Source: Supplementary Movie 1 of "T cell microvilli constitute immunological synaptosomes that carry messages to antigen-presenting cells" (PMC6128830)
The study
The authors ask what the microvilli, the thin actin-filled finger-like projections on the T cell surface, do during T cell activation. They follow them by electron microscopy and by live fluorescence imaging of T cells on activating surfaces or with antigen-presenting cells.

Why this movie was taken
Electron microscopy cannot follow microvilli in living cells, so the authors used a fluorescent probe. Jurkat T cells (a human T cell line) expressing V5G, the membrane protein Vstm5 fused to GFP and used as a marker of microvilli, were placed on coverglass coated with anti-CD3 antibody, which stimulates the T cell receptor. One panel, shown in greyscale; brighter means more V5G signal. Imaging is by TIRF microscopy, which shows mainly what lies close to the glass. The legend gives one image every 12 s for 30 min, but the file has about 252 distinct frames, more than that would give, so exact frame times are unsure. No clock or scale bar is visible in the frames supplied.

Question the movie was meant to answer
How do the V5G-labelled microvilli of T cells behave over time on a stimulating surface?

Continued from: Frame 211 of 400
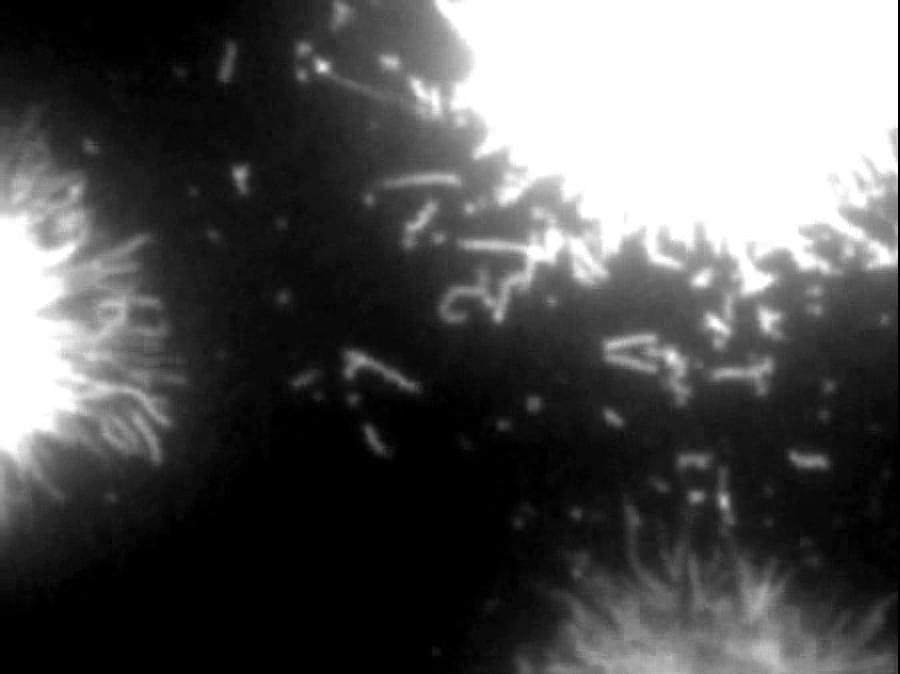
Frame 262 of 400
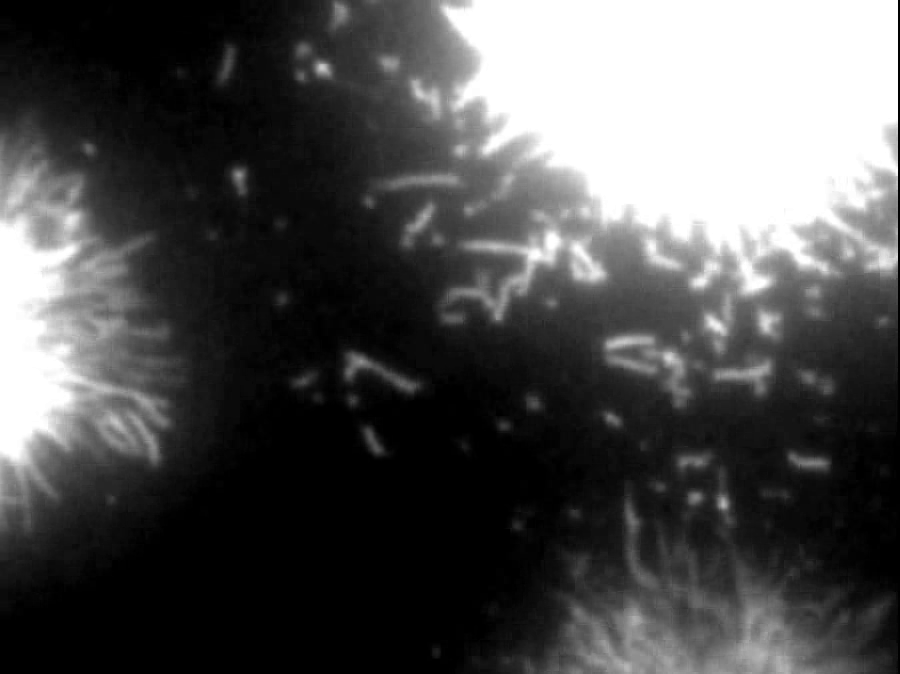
The very bright T cell is now withdrawing part of its margin and leaving microvillar membrane on the glass, so retraction joins free capture as a route to deposition. On the flank facing the fingered cell, the footprint pulls back over several steps, exposing narrow spikes, while a slender strand and spots stay outside it; elsewhere the edge barely moves once the general fading is allowed for. V-shaped and angled pieces keep their places. Anti-CD3 probably holds receptor-rich membrane more firmly than the retreating cell can pull it, though some pieces may have landed earlier and merely been uncovered, and links could persist above the TIRF layer.

The taut thread fades until it can hardly be seen, yet its outer bead stays put. Severing would explain this, but so would thinning or lifting.

Most older deposits persist, with only a few short additions, several of them near the dim cell. That cell's long bent projection lengthens and brightens even though all three cells dim toward the end, so more of it has probably settled on the glass. In the fingered cell, one looped structure among the fingers fades from view, leaving straighter fingers there, while a second, oval loop persists.

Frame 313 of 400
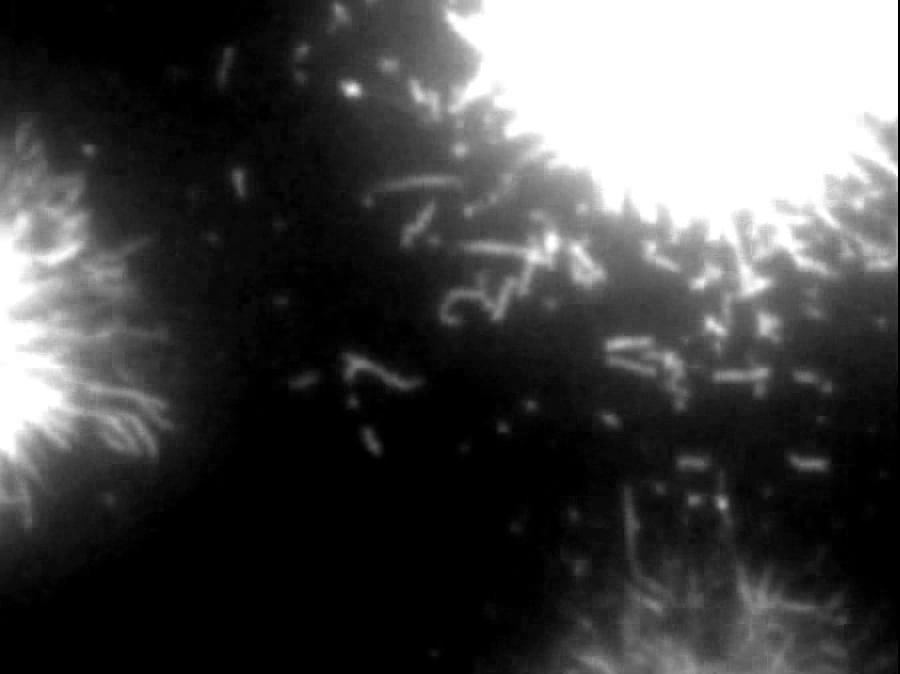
The bead on the taut filament is now being drawn toward the very bright T cell, so my account of a firmly anchored bead beyond a possibly severed thread looks wrong. It creeps inward in several steps, covering about a third of the distance to the deposits at the cell's corner, while the spots around it stay put. A tether too thin or too high to see in TIRF probably still pulls it, its hold on anti-CD3 having slipped; membrane flowing along the thread could look similar.

The bright cell's footprint seems to widen again and then shrink, but the other two cells brighten and dim in step with it and the deposits fade too. A change in how deeply TIRF reaches, with bleaching, explains this better than renewed withdrawal; the spikes exposed earlier remain exposed. Nearby angled and V-shaped pieces keep their places, so most deposited membrane resists whatever moves the bead. Almost nothing new lands, so capture has nearly stopped.

The dim cell's basal V5G and fine fringe rise and fall in the same rhythm, so they don't show a loss of contact by this cell alone. Its long projection stays on the glass and its bent base opens somewhat, as if pulled tauter. The fingered cell keeps its fingers.

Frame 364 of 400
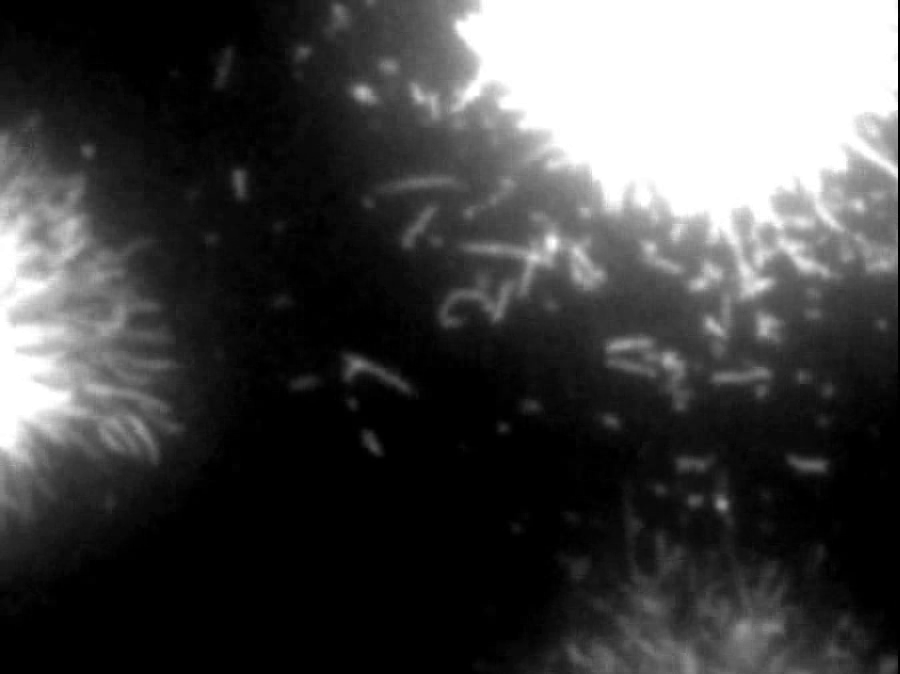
The very bright T cell's contact holds over most of its margin; at one stretch a notch opens, exposing short spikes and a loop that had been merged with the footprint, so local withdrawal or lifting probably continues there. The nearby V-shaped, angled and curled V5G deposits keep their positions, so anti-CD3 probably still holds this membrane firmly, and no clear new piece is captured. The bead keeps edging toward the cell, about half-way to its corner deposits now, and is stretched and dimmer than general fading would make it, which fits a hidden tether or membrane flow.

Stable position doesn't mean stable shape: one isolated filament loses its hooked end and straightens, and a short rod dwindles to spots, perhaps through local detachment, relaxation or beading.

The dim cell's long projection, which I described as staying on the glass, gradually fades almost away while the rods beside it stay bright, and its fan of spikes rearranges and dims, along with its base. Lifting or retraction would explain both. In contrast, the fingered cell shows more distinct fingers along its middle front, so it is still remodelling its contact.

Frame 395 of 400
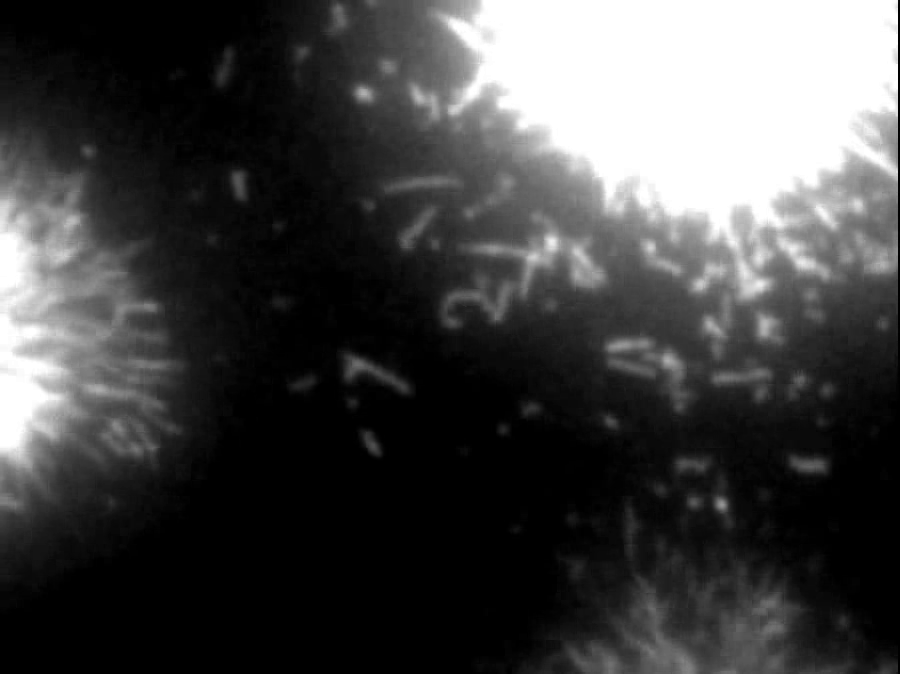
The T cells are largely holding their contacts while the membrane left on the anti-CD3 glass stays put. At the very bright cell's corner, a narrow spike abruptly reaches well beyond its earlier tip within one step and then swings slightly, so this cell can still push out or lay down a protrusion; a notch farther along still shows faint loops. The V-shaped, angled and curled deposits barely change, almost nothing new lands, and the bead no longer clearly advances, so tension on its hidden tether may have eased.

In the fingered cell, tips hold their positions, but a bundle of curved fingers breaks into short segments and dots while another finger brightens. Beading could fragment the bundle, though uneven lifting would look similar.

The dim cell's basal V5G shifts into streaks. The outer strip of its long projection becomes clearer again, with only a faint line back to the base, so the projection had probably lifted without being lost.

Overall, microvillar membrane persists after spreading and capture have stopped, but no projection has been seen cleanly breaking off, so its route onto the glass remains partly inferred.

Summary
T cell microvilli are actin-supported membrane projections that help the cell probe a surface. The file holds about 133 distinct images; at the stated 12 s each, it spans about 26 min. From 0 to 3 min (frames 1–46) the Jurkat cells spread on anti-CD3, probably by receptor-driven actin polymerisation. One cell's margin split into fingers where membrane between adherent strips apparently withdrew. Some projections seemed to touch the glass tip-first and then join the footprint.

From about 5 min (frames 70–76), V5G spots, rods and curved filaments appeared on bare glass, mainly around the brightest cell. Many arrived at nearly full length and stayed put, probably held by receptor–antibody bonds. On open glass between the cells, new pieces landed at roughly 8 per minute until about 11 min (frame 160), after spreading had largely stopped, then at about 3 per minute until 14 min (frame 211), and almost none came after 18 min. One filament laid down from the bright cell's corner straightened and beaded.

At about 15–17 min (frames 211–262) one flank of that cell withdrew, exposing spikes, while most deposits stayed. The later shrinkage of its outline largely follows a fading shared by all cells and deposits. The dim cell faded more than its deposits did; the fingered cell kept most of its fingers.

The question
On stimulating glass, V5G-labelled protrusions spread, settle, bundle, fade and bead, and V5G-positive membrane shaped like microvilli ends up outside the visible cell contacts and stays there. The movie answers clearly that such membrane accumulates and persists: the glass is bare at frame 1, bears many deposits by 97 and more by 211, and keeps most of them at 395. It answers only partly how they get there. Beading (211) and withdrawal past fixed pieces (262) suggest breakage or budding, but no clean separation is visible, and TIRF could hide links: two pieces beside the dim cell do connect to its projections, one by a faint thread. Without an unstimulated surface, this movie cannot show that receptor triggering is required, although the need for receptor activation is reported elsewhere [PMC6682677]. The probe may also contribute, since Vstm5 itself can induce protrusions [PMC5528877].

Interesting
1. Deposits cluster around the brightest cell, while its neighbours leave few obvious ones. Shedding may rise with V5G level, cells may differ in activation, or pieces from dimmer cells may simply be too faint to see. The clustering is clear; its cause is uncertain. Mix cells carrying different membrane dyes to assign sources, and compare graded V5G expression on anti-CD3 and non-stimulating glass.

2. A filament straightened and beaded, its thread faded, and the bead, still until 262, then crept about half-way toward the deposits at the cell's corner by 364 and stalled. Tension may thin a tether until it buds, with a hidden link still pulling. I am moderately confident about tension and unsure about severing. Image membrane and actin in three dimensions, then cut the thread by laser or inhibit myosin.

3. In the fingered cell, a V5G-rich band formed at the finger bases and extended inward until the centre was saturated too. Microvillar membrane may be gathering there as actin flow slows, or the base may be moving closer to the glass. My confidence is low. Image labelled actin and a uniform membrane dye with focus locked and without saturation.

